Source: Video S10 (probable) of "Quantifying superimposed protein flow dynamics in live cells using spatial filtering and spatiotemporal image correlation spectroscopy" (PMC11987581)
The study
The authors combine spatial image filtering with spatiotemporal image correlation spectroscopy (STICS), testing it on simulations, myosin II in endothelial cells and actin-based podosomes in human dendritic cells.

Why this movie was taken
It shows the unprocessed podosome data (label: Original Image, OI). A dendritic cell derived from human blood mononuclear cells transiently expresses LifeAct-GFP, which marks filamentous actin (brighter grey means more signal). The bright dots are podosomes, micron-sized actin-rich structures at the adhesion surface. No treatment is stated. Single confocal panel, one channel. The clock runs from 10:20 to 11:50 m:s, implying about 10 s per frame, although the methods state 15 s. Scale bar about 10 µm (from the stated 0.14 µm pixels).

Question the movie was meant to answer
Do the positions and the F-actin brightness of podosomes change over time, and if so, how are any changes arranged across the cluster?

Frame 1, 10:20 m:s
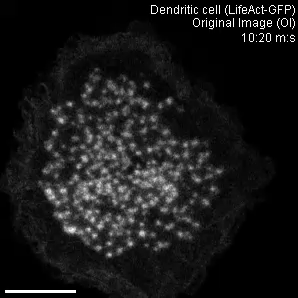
This dendritic cell grips its substrate with a large cluster of podosomes, and LifeAct-GFP reports the filamentous actin in each one. In other work, a podosome has a core of Arp2/3-branched actin, ringed by integrins and adaptors such as vinculin and talin. Unbranched, myosin IIA-bearing filaments link cores to their neighbours (PMC5062568, PMC6858452). Core polymerization pushes on the membrane while actomyosin pulls against it, so core actin oscillates; in human dendritic cells the average period is five to eight minutes, and neighbours rise and fall together over about 3 µm (PMC10202956). By its clock this movie lasts 90 s, and even at the 15 s interval stamped on a companion movie of the same frames it would catch only part of a cycle. It can show which neighbourhoods are gaining or losing actin, not a full oscillation.

At this moment the cell is well spread, and the cluster, about 250 cores across roughly 24 µm, fills much of its adhesive face and narrows to a tip at one end. A faint, ruffled band of cortical or lamellar actin surrounds it, separated in places by an actin-poor zone. Core actin is uneven: cores crowd into a hazy, brighter belt across the middle, an especially bright group sits at the margin of one flank, and others are dim. These differences could reflect oscillation phase, age, crowding or slight focus differences; one frame cannot distinguish them.

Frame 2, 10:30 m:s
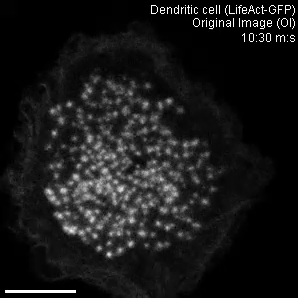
Over this interval the cluster keeps its layout while neighbouring podosomes gain or lose core actin together. Nearly nine in ten cores can be matched to their earlier positions, typically within about 0.1 µm, so they stay anchored while filaments turn over. The largest loss is in the crowded, ring-like clump just beyond the central gap, toward the flank opposite the bright edge group, while the belt on the other side of the gap gains actin. The gap itself becomes clearer, probably because bordering cores weaken, as cores there hardly move.

On that far flank an outlying core thins to a faint remnant and its neighbours fade, while another close by stays compact. A core at the narrow tip vanishes, several marginal cores along the edge-group flank dim, and an isolated outlying core between the tip and the far flank brightens. Such mixed changes suggest that the balance of Arp2/3-driven assembly and disassembly is set locally; whether the faders are dissolving or entering an oscillation trough needs later frames. The surrounding lamella also remodels, pushing out a small lobe with a folded rim. This frame is slightly smoother than the last, so small brightness differences are uncertain.

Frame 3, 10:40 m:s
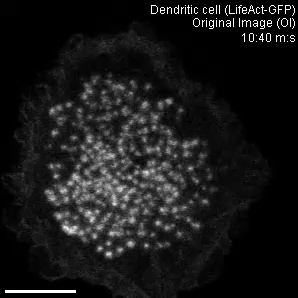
The cluster stays anchored, but podosomes beside the central actin-poor gap now change as a group. Toward the tip from the gap, cores that looked loosely scattered now trace an arc around a sparser patch. The cores there shift by little more than 0.1 µm, so the arc probably appears because some cores gain actin and others lose it in place, rather than because podosomes slide into line. Neighbours changing together would fit myosin II-bearing links that share tension, or a shared local actin supply; neither is labelled here.

The gap narrows and a core on the border away from the tip gains actin, so the gap behaves more like a local fluctuation than a steadily opening hole. The belt on the edge-group side gains most, while the ring-like clump beyond the gap dims further. At the margins, the faint remnant on the far flank almost disappears, favouring disassembly, and some marginal cores on the edge-group flank lose much of their actin. The outlying core between tip and far flank and the bright edge group persist. The new lamellar lobe remains.

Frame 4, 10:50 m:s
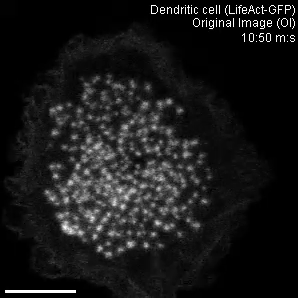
The podosome cluster stays anchored while core actin shifts among neighbours, with no cluster-wide rise or fall. The core on the lower border of the central gap, which I described as gaining actin, has already lost its prominence. That gain was therefore brief, whether a short actin fluctuation or a small change in focus. The bright, ring-like clump farther toward the adjacent flank also loosens into dimmer, separate cores. An outlying core at the upper margin on that same side brightens clearly, so gain and loss still coexist within a few microns.

The arc above the gap persists, with one core on its arm now brighter, making it more than a single-frame arrangement. Linked filaments under shared tension could hold such a pattern, but stable adhesion sites would also preserve it. On the flank where cores were fading, the faintest outer remnant is now essentially gone, consistent with disassembly, while the bright edge group persists.

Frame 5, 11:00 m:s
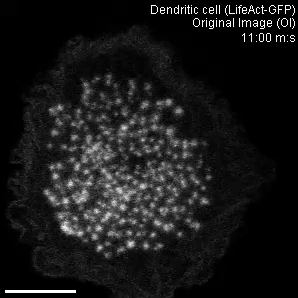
Podosomes beside the central gap lose actin together, while others a few microns away gain it, so core turnover looks locally grouped within a still-anchored cluster. The gap widens further as a small core on its border fades, and the crowded, ring-like clump beyond it keeps dimming, as it has since the start. Such steady loss over several intervals looks more like the falling phase of a slow oscillation than flicker. The nearby arc is still recognizable, though less even in brightness.

The clearest gain is between the belt and the broad end of the cluster, where a core becomes compact and bright. Toward the edge-group flank, a loose clump also compacts and brightens, while the clump just beyond it breaks into weaker, separate cores. Near the tip, cores inside the margin lose about half their actin and leave a sparser patch, yet the outlying core there brightens. On the far flank, a faint marginal core strengthens.

Shared tension or a shared supply of actin regulators could couple such neighbours, but small local height changes of the adhesive membrane could also dim or brighten groups. The edge group persists, and the lamella forms a clearer curled fold.

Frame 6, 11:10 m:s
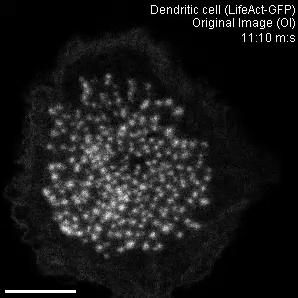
The podosome cluster stays anchored, and actin now starts to shift from inner cores toward the margins. Single marginal cores on both flanks brighten, as does one at the tip, while the ring-like clump beyond the gap and a dense clump inside the edge-group flank lose actin. A focus change of the whole cluster should not raise the margins while lowering the interior, so this is probably a real redistribution, though local membrane height could contribute.

The gap keeps its size. A different core on its border gains slightly while the one that flared earlier stays dim, so these border cores do not cycle together. The hazy cores beside the gap resolve into separate spots, and in the crowded belt several neighbours brighten together, consistent with local coupling but not showing what carries it.

At the tip, one core fades while neighbours form a more continuous, roughly radial streak. A core between the tip and the gap and a marginal pair at the broad end of the far flank also look elongated. Tension, merging or new actin between cores could all do this. The lamella continues to remodel, losing the rim of its broad lobe, while the bright edge group persists.

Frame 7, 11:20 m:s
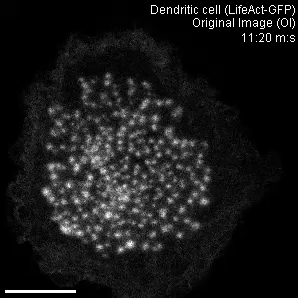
The podosomes keep their sites while actin continues to shift outward and the central gap partly closes. Marginal cores on both flanks gain for another interval, and two cores at the broad end brighten strongly, whereas the area once held by the ring-like clump keeps dimming. The gap has narrowed, widened and narrowed without spreading, which fits fluctuating actin around it better than a growing hole.

In the crowded belt, the neighbours that had brightened together blur into a hazier patch and a core at the belt's edge dims, yet the compact core between belt and broad end brightens further, its fourth rise in a row. Toward the far flank, two inner cores strengthen while a clump close to them weakens. Opposite changes this close together are hard to explain by focus alone and suggest locally set actin turnover.

At the tip, the radial streaks resolve into separate cores, so they were not lasting fusions. Between the tip and the gap, however, the elongated core lengthens and begins to line up with neighbours in a file. New filaments between these cores, perhaps under tension, could draw such a line. The bright edge group persists.

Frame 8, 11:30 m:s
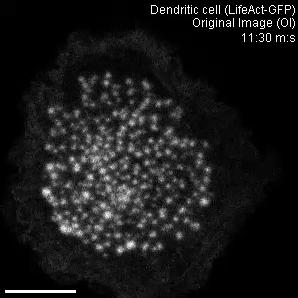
The central gap largely closes as cores around it gain actin, while inner podosomes toward the far flank and broad end lose it. The gap shrinks to less than half its previous area. At the same time a band of cores just inside the far margin dims, and cores between the belt and the broad end fade together and leave an actin-poor area, although the compact bright core beside it keeps its actin. Marginal cores on both flanks continue to brighten, so the outward shift has now run for several intervals.

In the belt the haze gathers into a rounded patch with few distinct cores, while the crowded group on the tip side of the gap softens only slightly and keeps most of its actin. Dense or interconnecting filaments among closely packed cores could give such a patch, although local membrane height could contribute.

Between the tip and the gap, the aligned cores join into a nearly continuous file about 4 µm long, with actin now filling the spaces between them. This is unlike the streaks at the tip, which separated again. At the tip, a few weak cores regain actin. The bright edge group persists, and total actin signal hardly changes, so turnover remains regional rather than a cluster-wide rise or fall.

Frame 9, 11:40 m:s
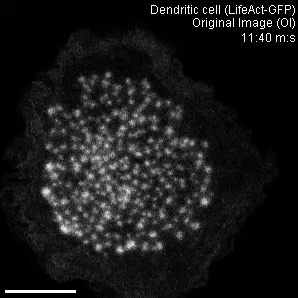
Several of the most prominent podosomes on the inner side of the edge-group flank lose core actin together, while cores nearby gain it. The compact core between belt and broad end, which had held its actin through the last interval, becomes dimmer and broader, as do two strong cores closer to the edge-group flank. Slight defocus could soften these, but a marginal core on the same flank and one bordering the actin-poor area brighten clearly, so uneven turnover remains the better explanation.

The rounded haze in the belt narrows and a distinct core emerges within it, although the patch as a whole stays bright, as it has for most of the movie. What changes quickly is its texture, whether single cores stand out or merge into dense actin, rather than its actin content. Toward the far flank, the two recently strengthened cores weaken, making their gain transient. The file of cores between the tip and the gap persists as a thin, straight line, so it is more stable than the earlier streaks; a bundle linking the cores would explain it, but LifeAct alone cannot show that. The central gap stays small and the bright edge group persists, while the lamella forms a faint looped fold at its margin.

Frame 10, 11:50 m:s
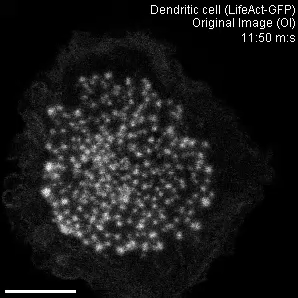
Podosomes along the inner side of the edge-group flank keep losing core actin together: one prominent core there dissolves into haze and the compact core nearer the broad end becomes faint and smeared. A second interval of loss makes a regional downswing more likely than a one-frame flicker. A compact core between them and the margin brightens, as do a marginal core on that flank and one bordering the actin-poor area, so defocus alone is a poor explanation.

In the belt patch, the core that had just emerged loses its distinctness and a bright spot appears at the patch's far end, probably from local assembly rather than a core travelling. Inner cores toward the far flank weaken further. The file between tip and gap begins to break into separate spots but is still aligned. The bright edge group looks broader and less peaked, while the looped fold in the lamella curls more clearly.

Over the movie, podosomes keep their sites to within a few tenths of a micron while actin rises and falls in neighbourhoods a few microns wide. On top of this the outer 1.5 µm of the cluster gains about a quarter in actin signal and the inner far side loses over a third, with little change in the total. This net shift toward the margin fits local coupling and perhaps part of a slow outward wave, but less than one expected cycle was recorded, so a travelling front is not shown.

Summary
This dendritic cell holds its substrate with a dense cluster of about 250 podosomes, marked by LifeAct-GFP. In other work, Arp2/3-driven actin growth pushes each core against the membrane while myosin II-bearing filaments pull back and link neighbours, so core actin oscillates, with an average period of five to eight minutes in human dendritic cells (PMC10202956).

Between 10:20 and 11:50 the cluster stays anchored while its actin is redistributed; the total signal changes by only about 2%. The bright ring-like clump beyond the central gap dims steadily until 11:30, losing about half its signal. The crowded belt on the other side of the gap gains actin and stays bright, appearing as a hazy patch at 11:30. From 11:10 marginal cores on both flanks brighten interval after interval. The gap widens until 11:00 and largely closes by 11:30. Near the tip, cores join briefly into radial streaks at 11:10, whereas a file about 4 µm long forms between tip and gap by 11:30 and is still aligned at 11:50. A few outlying cores disappear, one marginal group stays bright throughout, and the lamella remodels continuously.

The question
The movie answers this partly. Core actin clearly changes, in neighbourhoods: net gains and losses are shared over about 2 to 3 µm and are uncorrelated beyond about 4 µm, and a region's direction of change often persists for two or more intervals. Other dendritic cells show a similar range of about 3 µm (PMC10202956). Across the cluster, the outer 1.5 µm gains about a quarter in signal while the inner far side loses over a third, a shift from interior to margin. Opposite changes with a constant total argue against bleaching or a uniform focus change.

Positions change little. Over half of the cores can be followed throughout, and these end about 0.26 µm from where they began, partly through a common drift. The arc at 10:40 arises mainly from brightness changes in place. In a companion movie of the same frames, STICS vectors point in different directions from patch to patch, with no single flow across the cluster. That movie is stamped at 15 s per frame, so the true span may be 135 s rather than 90 s; either is too short to establish a period or a wave.

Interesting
1. The cluster margin takes over from the interior. Of the 40 brightest cores, 8 lie within 2 µm of the margin at 10:20 and 19 at 11:50. In other work, actin waves can spread outward from the cluster centre (PMC5062568), and actin released by shrinking cores is proposed to feed neighbours farther out (PMC10202956). Fairly sure of the pattern, unsure of the cause. Test: follow radial actin profiles for 20 min, with and without myosin II inhibition.

2. Cores can be joined by actin between them. The tip streaks (11:10) last about an interval, but the file between tip and gap persists for at least three frames (11:30 to 11:50), and its gaps fill with signal. A filament bundle could link these cores, though blur between close cores could contribute. Fairly sure of the appearance, unsure of the structure. Test: super-resolution imaging with labelled myosin II and Arp2/3 and a membrane-height measurement.

3. The far flank loses its outermost core to background by 10:50 while its remaining marginal cores brighten from 11:00 on, making the edge look more even. Selective loss of poorly connected podosomes could explain this. Low confidence, from one flank. Test: image vinculin or talin with actin in many cells and relate neighbour number to survival.

